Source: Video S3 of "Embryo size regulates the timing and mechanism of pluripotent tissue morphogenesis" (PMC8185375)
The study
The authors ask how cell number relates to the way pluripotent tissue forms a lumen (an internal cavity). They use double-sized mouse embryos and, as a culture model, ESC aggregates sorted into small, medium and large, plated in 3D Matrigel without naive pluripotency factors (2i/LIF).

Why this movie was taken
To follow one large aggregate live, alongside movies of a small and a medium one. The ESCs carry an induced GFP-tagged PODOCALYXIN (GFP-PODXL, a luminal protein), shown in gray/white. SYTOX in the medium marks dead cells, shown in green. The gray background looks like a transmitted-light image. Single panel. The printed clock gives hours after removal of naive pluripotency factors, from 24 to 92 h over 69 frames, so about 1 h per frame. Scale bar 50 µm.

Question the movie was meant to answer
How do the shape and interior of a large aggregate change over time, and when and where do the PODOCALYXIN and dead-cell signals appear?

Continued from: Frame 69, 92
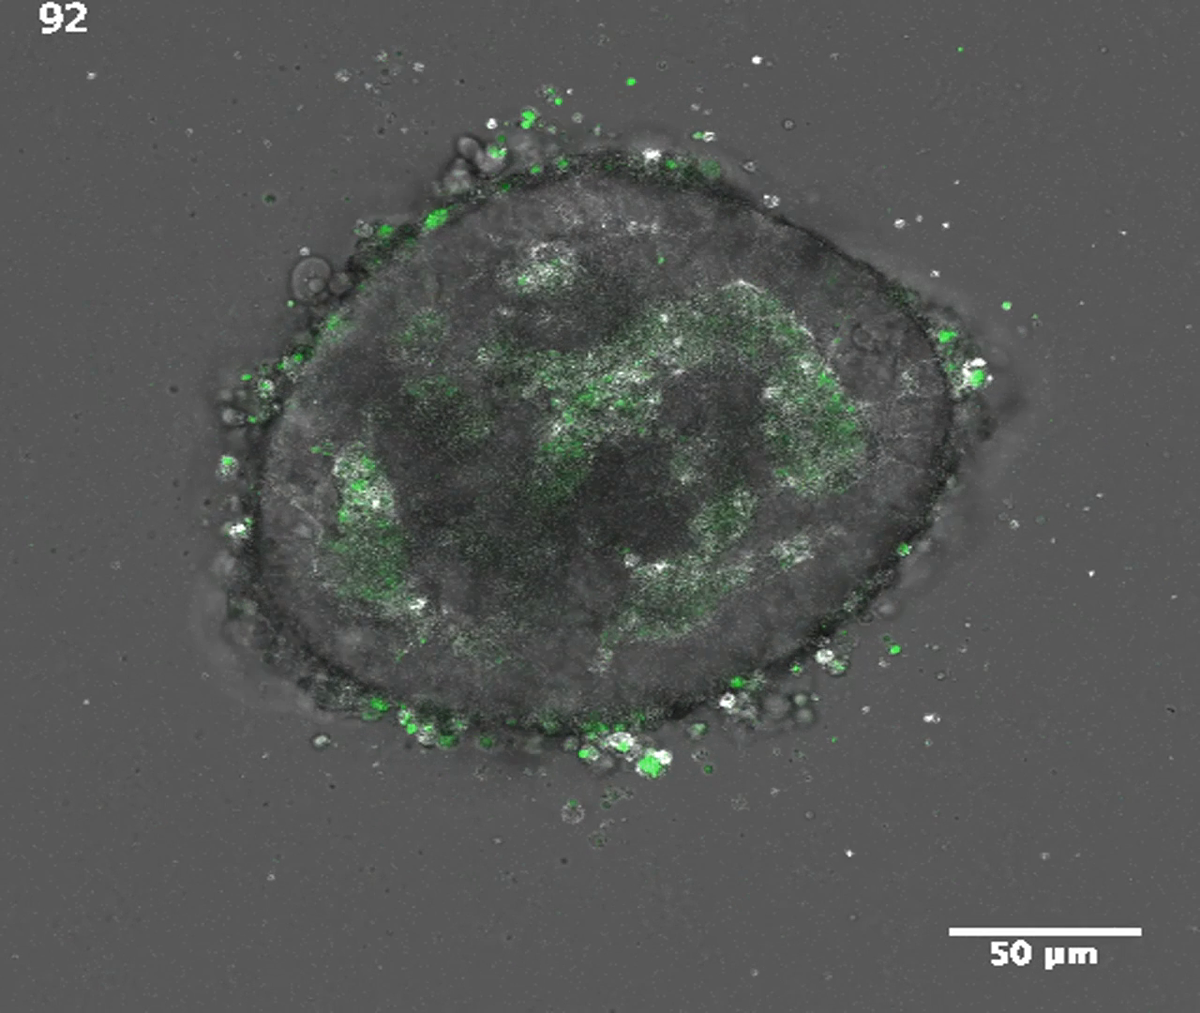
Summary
Pluripotent cells in a large aggregate can polarise, but many lack matrix contact, so they must coordinate apical sites while inner cells die. At 24 h the ball was solid and lobed, about 90 µm wide, with patchy PODXL. PODXL reached cell borders from 34 to 40 h, and SYTOX first marked a loose outer cell and a few inner specks at 41 h. Interior death spread from 46 to 51 h. A compact dead site at the centre became a PODXL/SYTOX ring from 49 to 53 h, suggesting a lumen, then closed into a filled patch. The outer cells formed a smooth boundary by 60 to 63 h. By 68 to 69 h, PODXL favoured a level about 20 µm beneath it, probably the inward apices of tall rim cells, and the outermost layer was almost free of SYTOX. From 72 h PODXL gathered into separate pockets mixed with dead material. Those under the rim enlarged or linked, best supported beneath the upper and side rim from 88 h, while two central clumps faded between 79 and 86 h. By 92 h the aggregate was about 180 µm wide, with several debris-filled compartments around a dark, SYTOX-poor core, probably living cells, and no clearly open shared cavity.

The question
The movie answers this partly. Shape is clear: the lobed ball (24 h) became smooth (63 h), then a larger oval (84 and 92 h). Timing and place are fairly clear: PODXL was present from the start, outlined cells by 38 to 40 h, favoured sites beneath the rim by 68 to 69 h, and enclosed dead material at 74 h. SYTOX appeared at 41 h, was densest in the deepest tissue until about 67 h, then was strongest at PODXL sites and largely spared the rim. Size matters by comparison: the small aggregate gathers PODXL at one central focus by 42 h, and the medium one makes a single PODXL-lined cavity packed with SYTOX by 63 to 73 h, whereas this one makes several sites later. The authors' description of these movies says a single cavity opens only when inner cells die; here death and multiple sites are visible, but that opening is not. Brightness jumps at 72 to 74 h occur in all three movies, probably from a change in recording or medium, so they do not time death or PODXL delivery. Whether the sites are true lumens, connected in three dimensions, or made by death is not settled, because one plane shifts in focus and debris hides the interior.

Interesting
1. The aggregate elongates. Its two dimensions are about 133 by 124 µm at 63 h but 181 by 148 µm at 92 h. Growth may be uneven, or early axis formation may have begun. The shape change is clear in this plane; its cause is a guess. 3D imaging of many aggregates with T/Brachyury and proliferation markers would test it.

2. Dead cells outside carry PODXL rims (49, 63 and 84 h). These may be unpolarised cells excluded from the epithelium, or PODXL may spread over the membrane during death. I am confident of the rims, not the route. Mosaic membrane labelling and live caspase reporters would separate these.

3. Death starts densest at the centre, yet later SYTOX lies mainly at PODXL sites beneath the rim while much of the core is SYTOX-poor. This is not simple whole-core death; in embryoid bodies, death also makes multiple small peripheral cavities (PMC3991392). Cells may die beside apical sites, or debris may collect there. The overlap is fairly secure, though poor dye penetration or light loss could darken the core. From 86 to 92 h bright PODXL inside falls to under half and SYTOX becomes diffuse while outside debris stays bright, perhaps debris breaking down. Caspase inhibition, PODXL loss and cleared-sample imaging could distinguish these.

